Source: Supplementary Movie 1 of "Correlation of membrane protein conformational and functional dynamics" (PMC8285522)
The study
The authors use OmpG, a 14-stranded β-barrel outer membrane channel with seven extracellular loops, as a model for gating. They compare high-speed atomic force microscopy (HS-AFM), single-channel electrical recordings and molecular dynamics simulations, with a focus on loop-6, which sits at the pore entrance.

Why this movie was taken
It is the basic imaging of the channels in a membrane at two pH values. Purified, unlabelled OmpG was refolded, reconstituted in POPE/POPG (80:20) bilayers, where it packs in 2D crystals of dimer rows, and placed on mica in buffer. The extracellular face is seen. Left: pH 7.6. Right: pH 5.0. These are separate recordings. Middle: still averages of OmpG dimers, pH 7.6 above and pH 5.0 below. Colour reports height (brighter is higher); the height scale may differ between the two sides, so brightness should not be compared directly. 200 ms per frame, clock 0.0 to 25.4 s. Scale bars 5 nm.

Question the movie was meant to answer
What does the extracellular surface of single OmpG molecules look like at each pH, and does it change over time?

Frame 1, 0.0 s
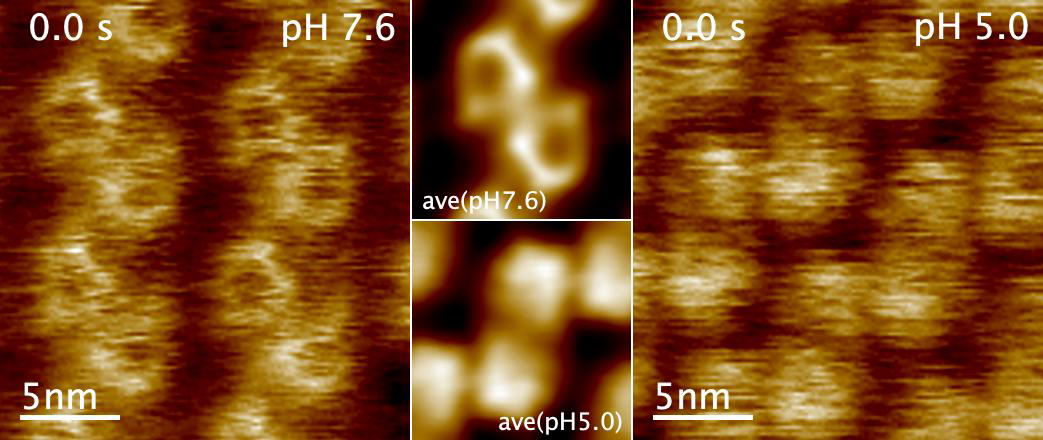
OmpG is a monomeric porin from the outer membrane of *E. coli*: a 14-stranded β-barrel around one wide, water-filled pore that passes ions and small solutes such as sugars. Its rigid barrel is capped on the outside by seven flexible loops. In one pair of crystal structures, loop-6 lies clear of the pore near pH 8 and folds across it at pH 5.6 (PMC13729952). The proposed switch is a pair of histidines, hydrogen-bonded in the open form, that repel each other when acid protonates them; NMR in bilayers found the loops mobile at both pH values and questioned this (PMC5727033). The dimers here come from crystal packing and are not functional units. The experiment asks how the extracellular surface differs with pH, and whether single molecules change over seconds.

At pH 7.6 many channels have an open entrance: a raised rim surrounds a central depression, and the rim is highest on one side, as in the average. The two pores of a dimer are related by a half turn, with lower lipid between rows. At pH 5.0 the molecules are filled mounds with no resolved entrance, and the close-up shows no steady central hole. This fits loops covering the pore, probably including loop-6, but topography alone cannot identify the loop or prove that current is blocked. Mobile loops blurred by the scanning tip could also hide an opening. One frame cannot show dynamics.

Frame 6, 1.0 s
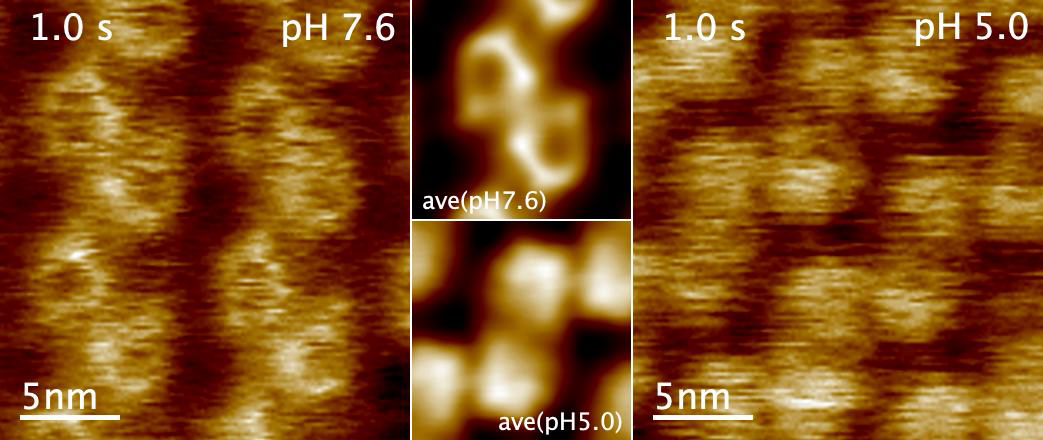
Over this second the channels keep their pH-specific surfaces, and no molecule clearly switches from one form to the other. At pH 7.6 the same entrances reappear scan after scan, most clearly in the upper member of each dimer, while the crest of the rim breaks up and re-forms differently each time. At pH 5.0 every resolved molecule stays a filled mound. One mound looks lower in the last two scans, but that is too close to the flicker to count as a conformational change.

The barrels hold their lattice positions, so any real motion is probably in the loops above them. Loops fluctuate far faster than 200 ms, and the tip scans line by line, crossing each channel for only part of that time. Rapid motion therefore probably shows up as broken lines and streaks, which tip noise also makes. Brief closures, known as millisecond flickers in OmpG current recordings at neutral pH, would mostly be missed here. The less distinct entrances in the lower members probably reflect their opposite orientation to the scanning tip, since both are the same protein.

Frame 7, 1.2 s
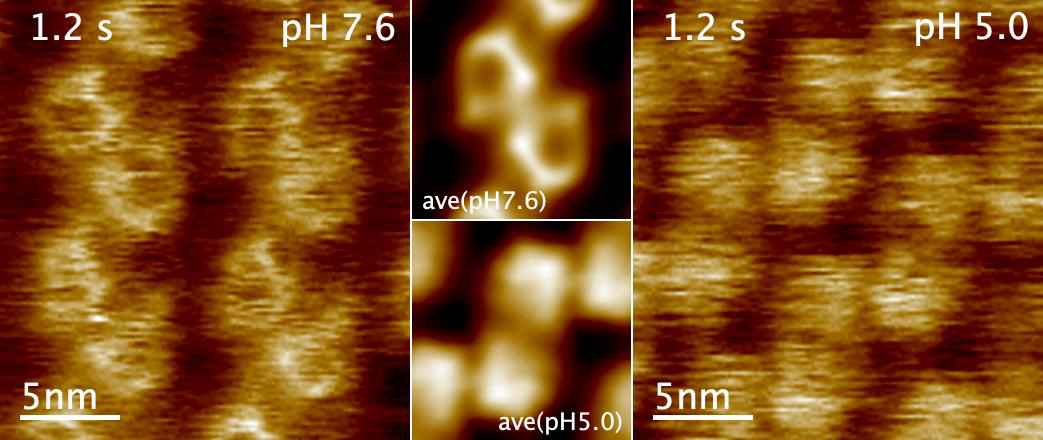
Neither population makes a lasting change in this 200 ms step, although one neutral-pH entrance fills. At pH 7.6 the upper member of the lower left dimer, open at 1.0 s, is crossed by high streaks and loses most of its central low at 1.2 s. A loop may have moved over the pore as the tip passed, but one scan cannot separate this from noise. Lower members of some dimers show their entrances: the one in the upper left dimer has a rim curving around a central low, and the lower right one keeps the curved crest it already had at 1.0 s. Both members of a dimer can therefore display an open pore, as expected for identical barrels.

At pH 5.0, two neighbouring molecules look more distinct and one appears slightly higher, yet both remain filled, with no lasting central depression. The change is within scan-to-scan flicker. A cover that persists while its surface texture varies fits loops that stay over the pore but still fluctuate.

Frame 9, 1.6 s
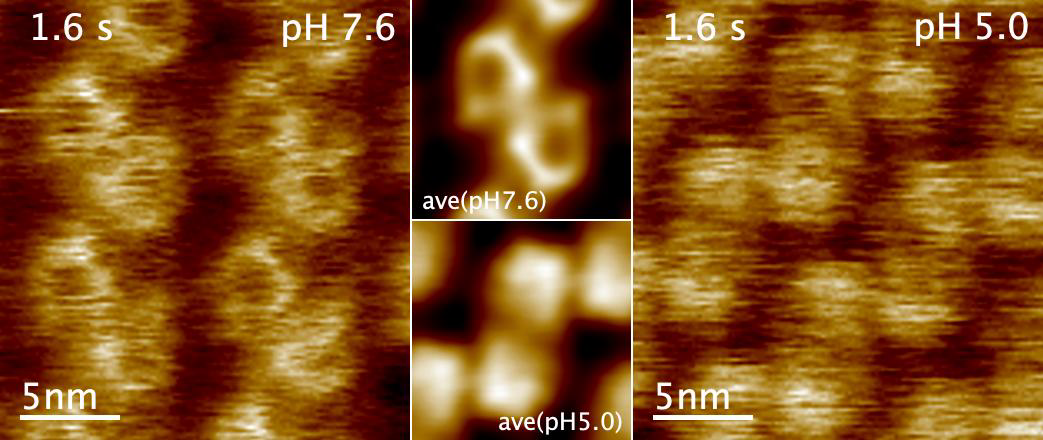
The channels stay in their pH-specific forms over these 400 ms. At pH 7.6 both upper members of the lower dimers show a well-defined rim around a low centre. In the upper left dimer, the lower member's entrance fills in, while the lower member of the neighbouring dimer shows its own more clearly. These changes follow no common order, even between partners, which is compatible with OmpG gating as a monomer, although random noise would also be uncorrelated. A filled entrance could mean a loop spent more of that scan over the pore, but one or two scans cannot establish closure.

At pH 5.0 the central molecule shows a slight dip between two higher patches in the last scan only. It lacks the rim and central low of the neutral form, so this is probably loop fluctuation or noise on a cover that remains in place, not reopening.

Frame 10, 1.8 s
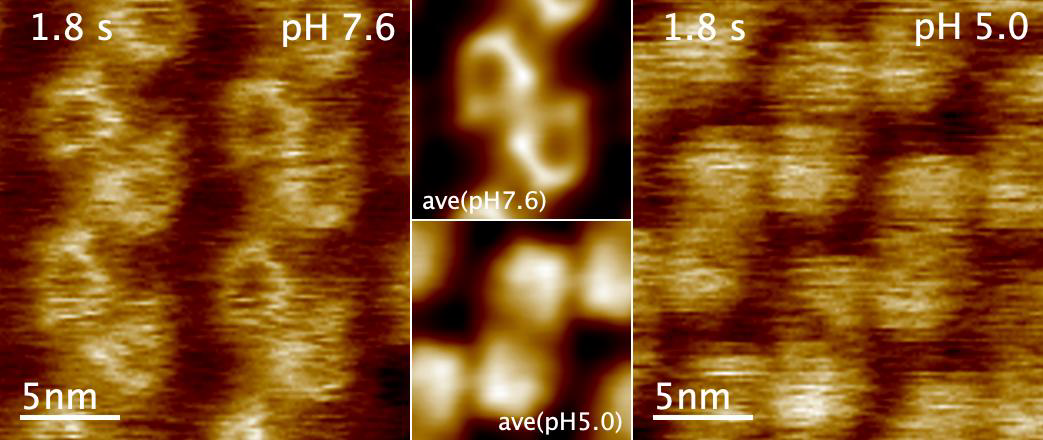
Single channels keep fluctuating around their pH-specific forms, with no lasting switch in this 200 ms step. At pH 7.6, the upper members of both upper dimers regain a clearer rim around a low centre, and the lower right dimer's upper member shows an almost complete ring. The upper right dimer's lower member, which showed its entrance one scan ago, now looks more filled. Such quick reversals suggest mobile rim loops or noise around an open average, rather than stable closure. The lower members are again less distinct as a group, so scan orientation probably still contributes.

At pH 5.0, the molecules in the right-hand part of the lattice remain covered; one now has a broader, more even top, and none gains a rim with a central low. Since pH is constant, protonation probably keeps the loops biased toward covering the pore while they still move; which groups carry that bias, histidines or others, is not shown here and is debated in other work (PMC5727033).

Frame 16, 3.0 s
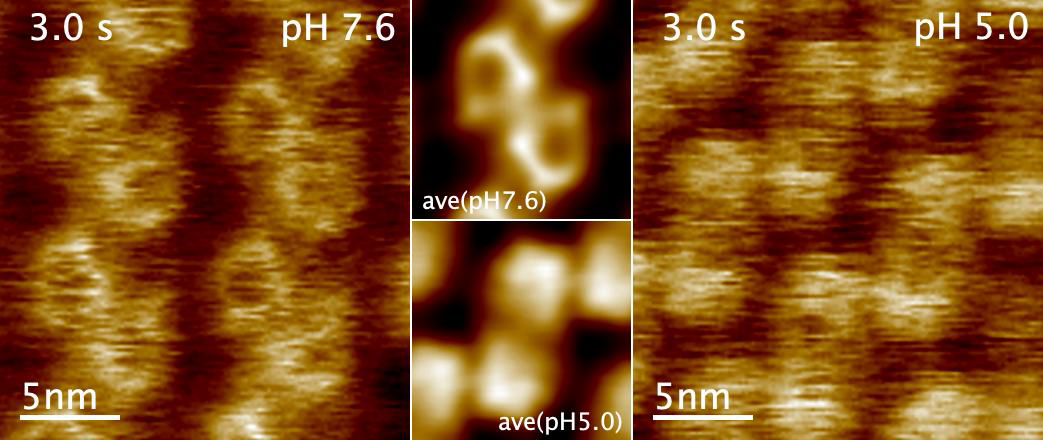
At both pH values the channels fluctuate around their usual surfaces, and none switches for good over these 1.2 s. At pH 7.6 the upper member of the lower right dimer has a ring at 2.0 s, a broken rim around the same low at 2.2 s, a ring again at 2.4 s, high streaks across it at 2.6 s, and a clear ring at 3.0 s. The upper left dimer's upper member keeps a low behind a faint rim at 2.4 s, is streaked at 2.6 s, regains its entrance at 2.8 s and is almost completely filled at 3.0 s, while its lower partner now shows a rim around a low centre. An entrance that keeps returning argues against stable closure: the loops probably explore many arrangements around an open one, though noise contributes too.

At pH 5.0 the right-central molecule looks less distinct around 2.2 s, then becomes prominent by 3.0 s, without exposing a lasting central low. If its loops moved, they probably rearranged within the cover rather than uncovering the pore; the height change alone cannot separate this from tip noise.

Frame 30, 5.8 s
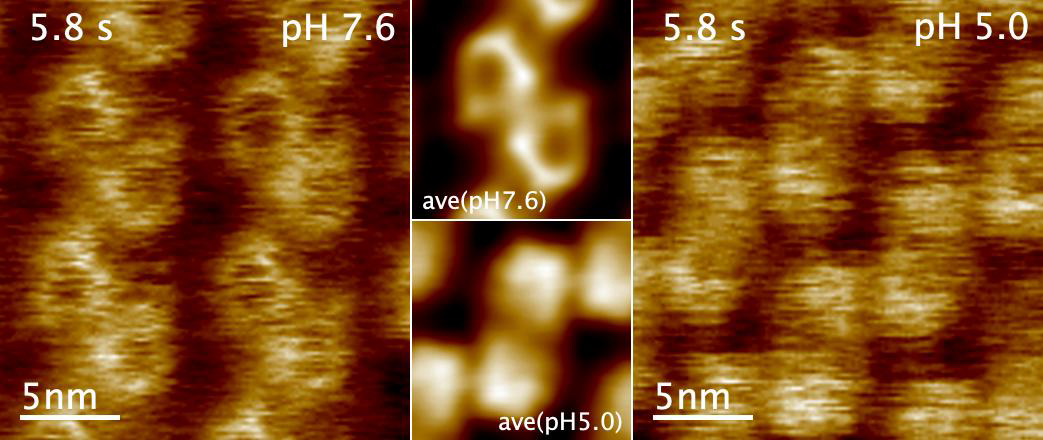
By nearly 6 s, each OmpG population still occupies the surface state its pH favours, so any excursions are short compared with the time the channels spend near their average form. At pH 7.6 the upper member of the upper left dimer has a broken rim at 3.4 s, a high streak across its entrance at 3.8 s, a clear ring at 4.0 s, a fainter one at 4.4 s, and shows its entrance again at 4.8 and 5.4 s. Its neighbour across the row follows a different course: it is open at 3.4 s and fills at 4.2 s, when the first channel keeps its low. The same scan lines cross both, so a general loss of tip tracking does not easily explain these changes; separate loop movements or local noise could. Lower members also show partial rims at times, such as the lower right one around 4.0 to 4.4 s.

At pH 5.0 the right-central molecule remains a filled mound while its high patches shift. In earlier current recordings OmpG gates stochastically between pH 5 and 6 (PMC5727033); openings much shorter than 200 ms would mostly fall between tip passes, so persistent cover does not mean uninterrupted closure.

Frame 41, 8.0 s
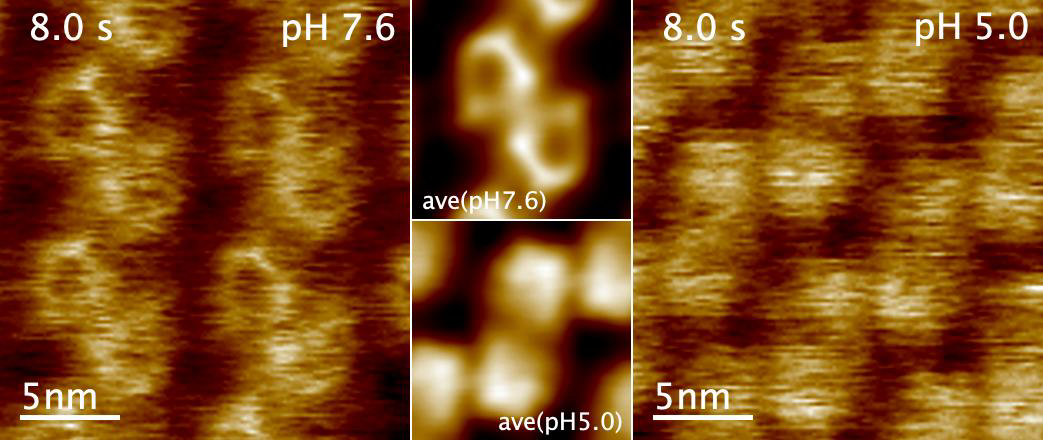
Two neutral-pH channels lose and regain their entrances, and both return to the same open form in the same place with the same asymmetry. At pH 7.6 the upper members of the two lower dimers are broken or streaked in several scans from 6.2 to 6.8 s, and the left one is completely filled at 6.8 s. The upper members of the upper dimers keep their lows through those scans, so this is not a general closure or a general loss of resolution. By 7.6 s both lower-dimer entrances are clear rings, and at 8.0 s the high crest runs from the far end of the ring along the side leading to the dimer partner, as in the average. Single molecules therefore show the open, lopsided rim themselves; averaging does not create it. Its fixed orientation probably reflects strand extensions and loops of unequal height on a rigid barrel. The fillings fit loops crossing the pore, though the two neighbours share scan lines, so a brief tracking problem there remains possible.

At pH 5.0 the right-central molecule looks lower at 6.2 s, regains a high patch by 7.2 s and is prominent at 8.0 s, without a lasting central opening. The loops may shift, but the cover over the entrance persists.

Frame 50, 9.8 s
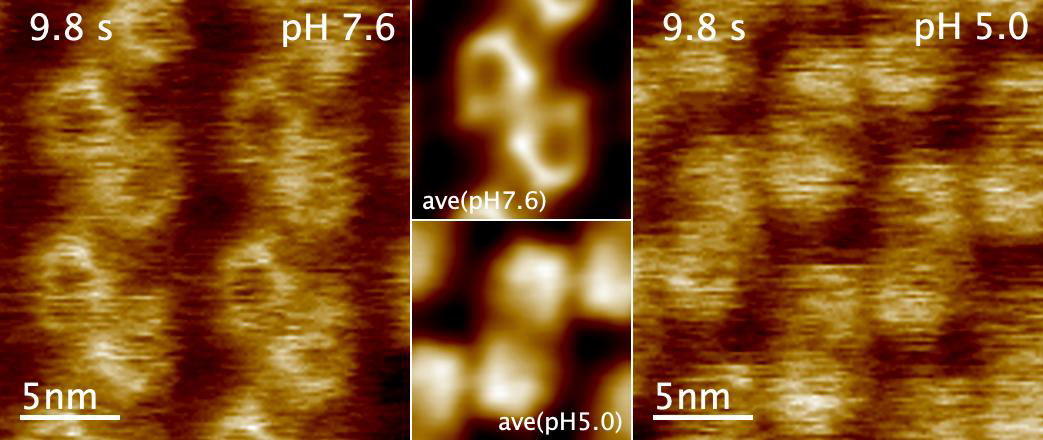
Individual OmpG channels at pH 7.6 now fluctuate differently from their neighbours, while the open form still dominates. The upper member of the lower right dimer keeps a ring around its low centre in nearly every scan. Its neighbour in the lower left dimer looks partly filled from 8.4 to 8.8 s, then shows its entrance again at 9.2 and 9.8 s. At 8.8 s both left-hand upper members look filled or faint while both right-hand ones show a clear low. Neighbours at the same level are crossed by the same scan lines, so a general loss of tip tracking does not easily explain this contrast. Independent loop movements probably contribute, although local noise remains possible and loop-6 cannot be singled out.

At pH 5.0 the right-central molecule's high patch lies along one edge at 8.4 s, becomes a compact mound at 8.8 s, is uneven at 9.6 s and compact again at 9.8 s. Its entrance stays covered, as expected if the loops shift within the closed arrangement.

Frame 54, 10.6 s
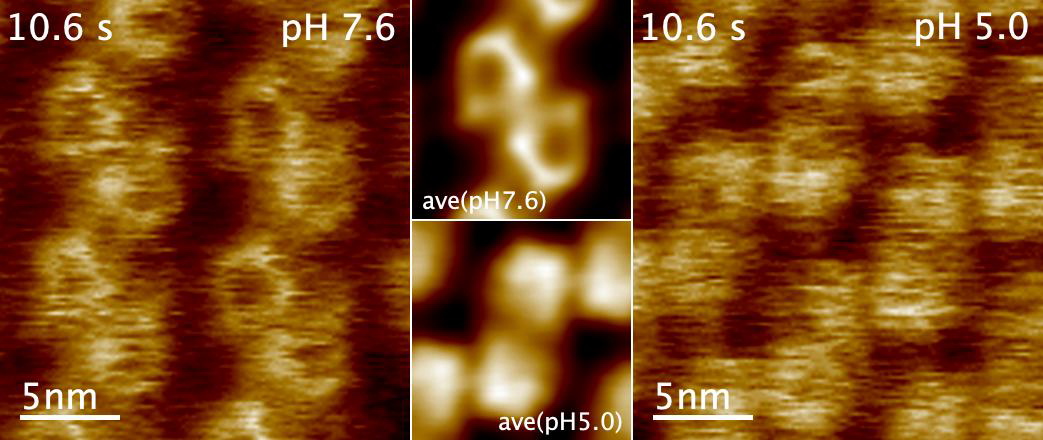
The neutral-pH channels keep returning to the open form, and the lower dimer members now show its lopsided rim more plainly. At 10.6 s, the lower member of the upper left dimer has a high spot beside its partner, and that of the lower right dimer has a crest running down the same side. This is where the average puts the crest, so both orientations probably share one loop arrangement, related by a half turn. Among the upper members, the upper right one keeps its entrance in every scan from 10.0 to 10.6 s while its rim changes shape. The lower left one is partly filled at 10.0 s, open at 10.2 and 10.4 s, and has a smaller low at 10.6 s, when its right-hand neighbour has a wide ring. One filled scan could be loop motion or noise.

At pH 5.0 the right-central molecule's high patch moves to one side at 10.2 s, spreads at 10.4 s and forms a ridge at 10.6 s, with no lasting central low. Loops may be rearranging within the cover, but the flicker is too large to trace one.

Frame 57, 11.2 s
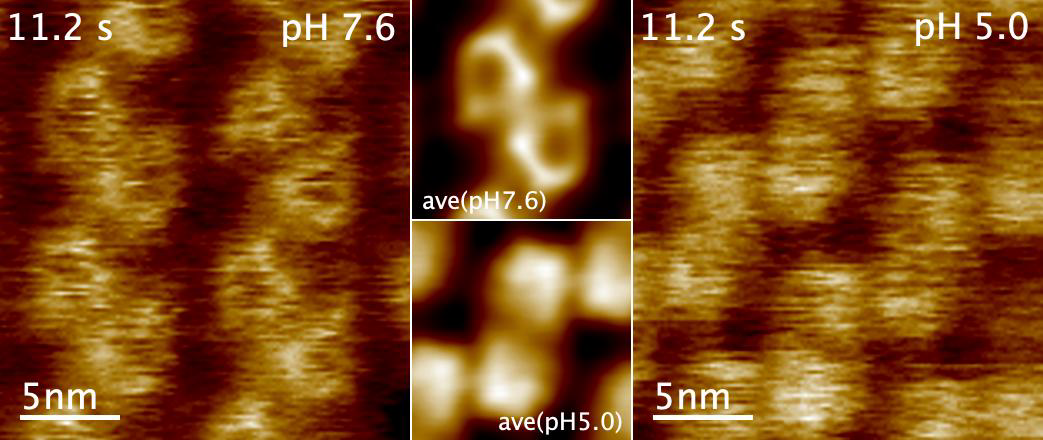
One neutral-pH channel fills for a single scan while its dimer partner shows an entrance, so the two barrels of a crystal dimer need not change together. At pH 7.6 the upper right dimer's upper member still shows its low centre at 11.0 s but is a narrow mound, higher at its centre than around it, at 11.2 s. Its lower partner, shallow at 10.8 and 11.0 s, has a rim around a low in that scan. Separate loop movements fit this, as expected if each OmpG barrel gates on its own, but a single scan cannot separate them from noise. The upper left dimer's upper member has a clear ring at 11.0 s and blurs at 11.2 s. The lower left one is open at 10.6 s, loses most of its low at 10.8 s, regains part of it at 11.0 s and is streaked and filled at 11.2 s, while its right-hand neighbour keeps an entrance throughout.

At pH 5.0 the right-central molecule's ridge shrinks to a smaller patch by 11.2 s, without a lasting opening.

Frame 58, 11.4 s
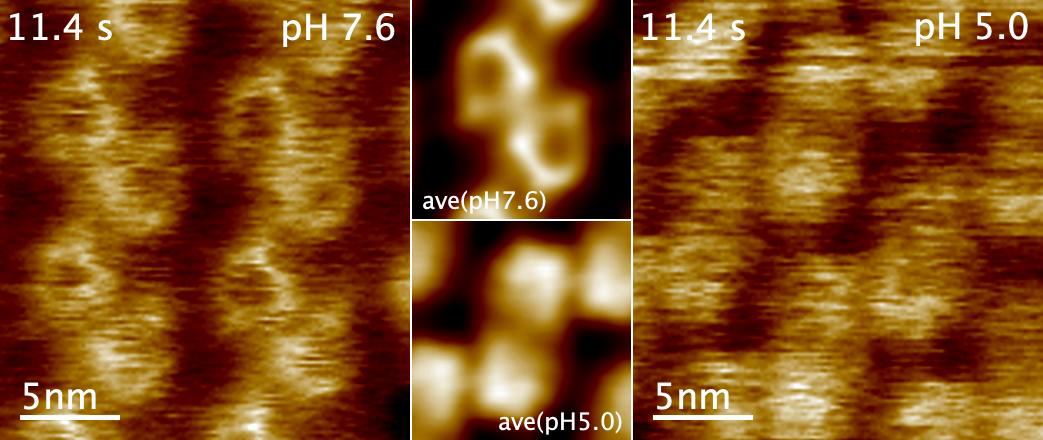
The upper right dimer's upper member reopens within one scan, so the filled entrance at 11.2 s was not a stable closure. At pH 7.6 it again has a clear rim around a low centre, while its lower partner has a broad crest beside a low that is less sharply outlined than before but no shallower. A loop could have passed briefly over the upper pore, but noise would look the same. Both lower dimers' upper members also regain rings, and the upper left one regains its crest on the side leading to its partner. As all four sharpen together while the lower members stay indistinct, tip tracking and scan orientation probably explain part of this, rather than shared gating.

At pH 5.0 one molecule's high ridge becomes a rounder mound while its left-hand neighbour looks lower. Neither gains a rim around a central low, so the loops probably still cover the pore, and these height changes remain within the flicker.

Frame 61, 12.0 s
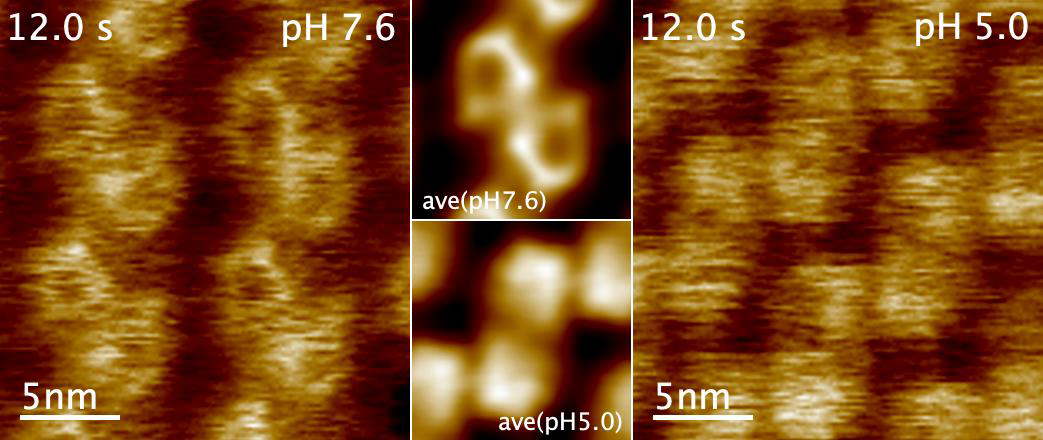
The neutral-pH channels stay mostly open over these 600 ms, and the rim varies from molecule to molecule. At pH 7.6 the lower right dimer's upper member keeps a low centre in every scan. The upper left dimer's upper member has a clear ring through 11.8 s, then looks broken and partly filled at 12.0 s. In the upper right dimer, the upper member's outer rim is faint at 12.0 s, but its crest on the side leading to its partner remains. That side is also high in the average, so it is probably a taller or stiffer part of the rim, while the fainter side may be lower or more mobile. The filled scan alone could be noise.

At pH 5.0 the central molecule's high patch becomes a ridge along one edge at 11.6 s, evens out at 11.8 s, and curves around a slight dip at 12.0 s. The dip appears in only one scan and lacks the neutral form's tall rim, so this is not evidence of opening; the loops probably still cover the pore.

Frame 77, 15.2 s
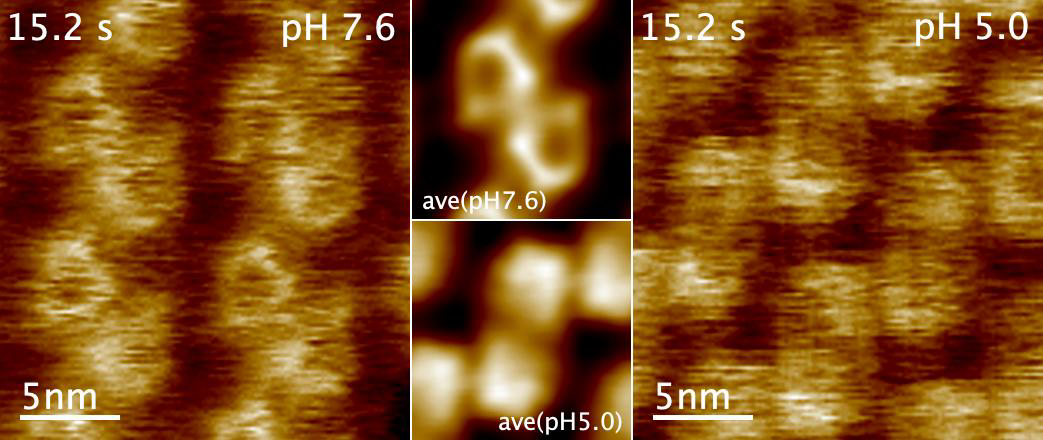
Over these 3 s the neutral-pH channels still keep returning to the open form. At pH 7.6 the lower right dimer's upper member shows a low centre in most scans, with an especially clear ring at 13.0 and 14.2 s. The upper right dimer's upper member is open at 13.6 s, has a short high streak across its entrance at 14.2 s, and is open again by 14.6 s. A loop may have crossed the pore while the tip passed over those few lines, but a tip artefact would look the same. At 15.2 s this entrance is faint, while its lower partner shows a crest curving around a low.

At pH 5.0 the right-central molecule fades at 13.0 s, becomes a broad, high mound at 14.2 s, narrows at 14.6 s and is lower at 15.2 s, without gaining a central low. Beneath this flicker the acid cover has its own fixed asymmetry: averaged over these 3 s, the molecules that share this one's orientation all have their highest part off centre, toward the same side. The covering loops therefore probably keep one preferred arrangement, and much of the scan-to-scan patchiness may be noise or fast motion around it.

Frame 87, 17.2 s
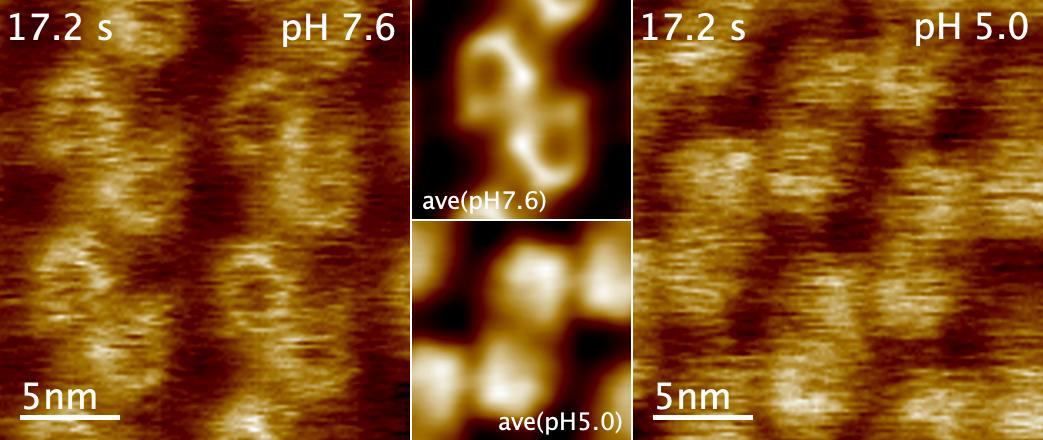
The neutral-pH channels keep returning to the open form after brief fillings. At pH 7.6 the upper right dimer's upper member is filled and streaky at 16.8 and 17.0 s, while its lower partner shows a deep, clear entrance at 16.8 s. By 17.2 s the upper one has a thin rim around a low centre, and the partner still has a crest curving around its own, shallower low, close to the average. Partners can therefore differ in one scan and both look open in another, so one need not close when the other opens. The lower right dimer's upper member also fills at 16.8 s and is open again at 17.0 s, when the upper right one remains filled, so the two recover separately. The upper left dimer's upper member has a clear ring at 15.8 and 16.6 s, then is partly filled at 17.2 s, when the lower right ring is sharp. Independent loop motion fits this, though noise remains possible.

At pH 5.0 the right-central molecule's streaky patches become a rounder, more even mound by 17.2 s, and its left neighbour looks narrower. Neither exposes a lasting low, so loops probably still cover the pore.

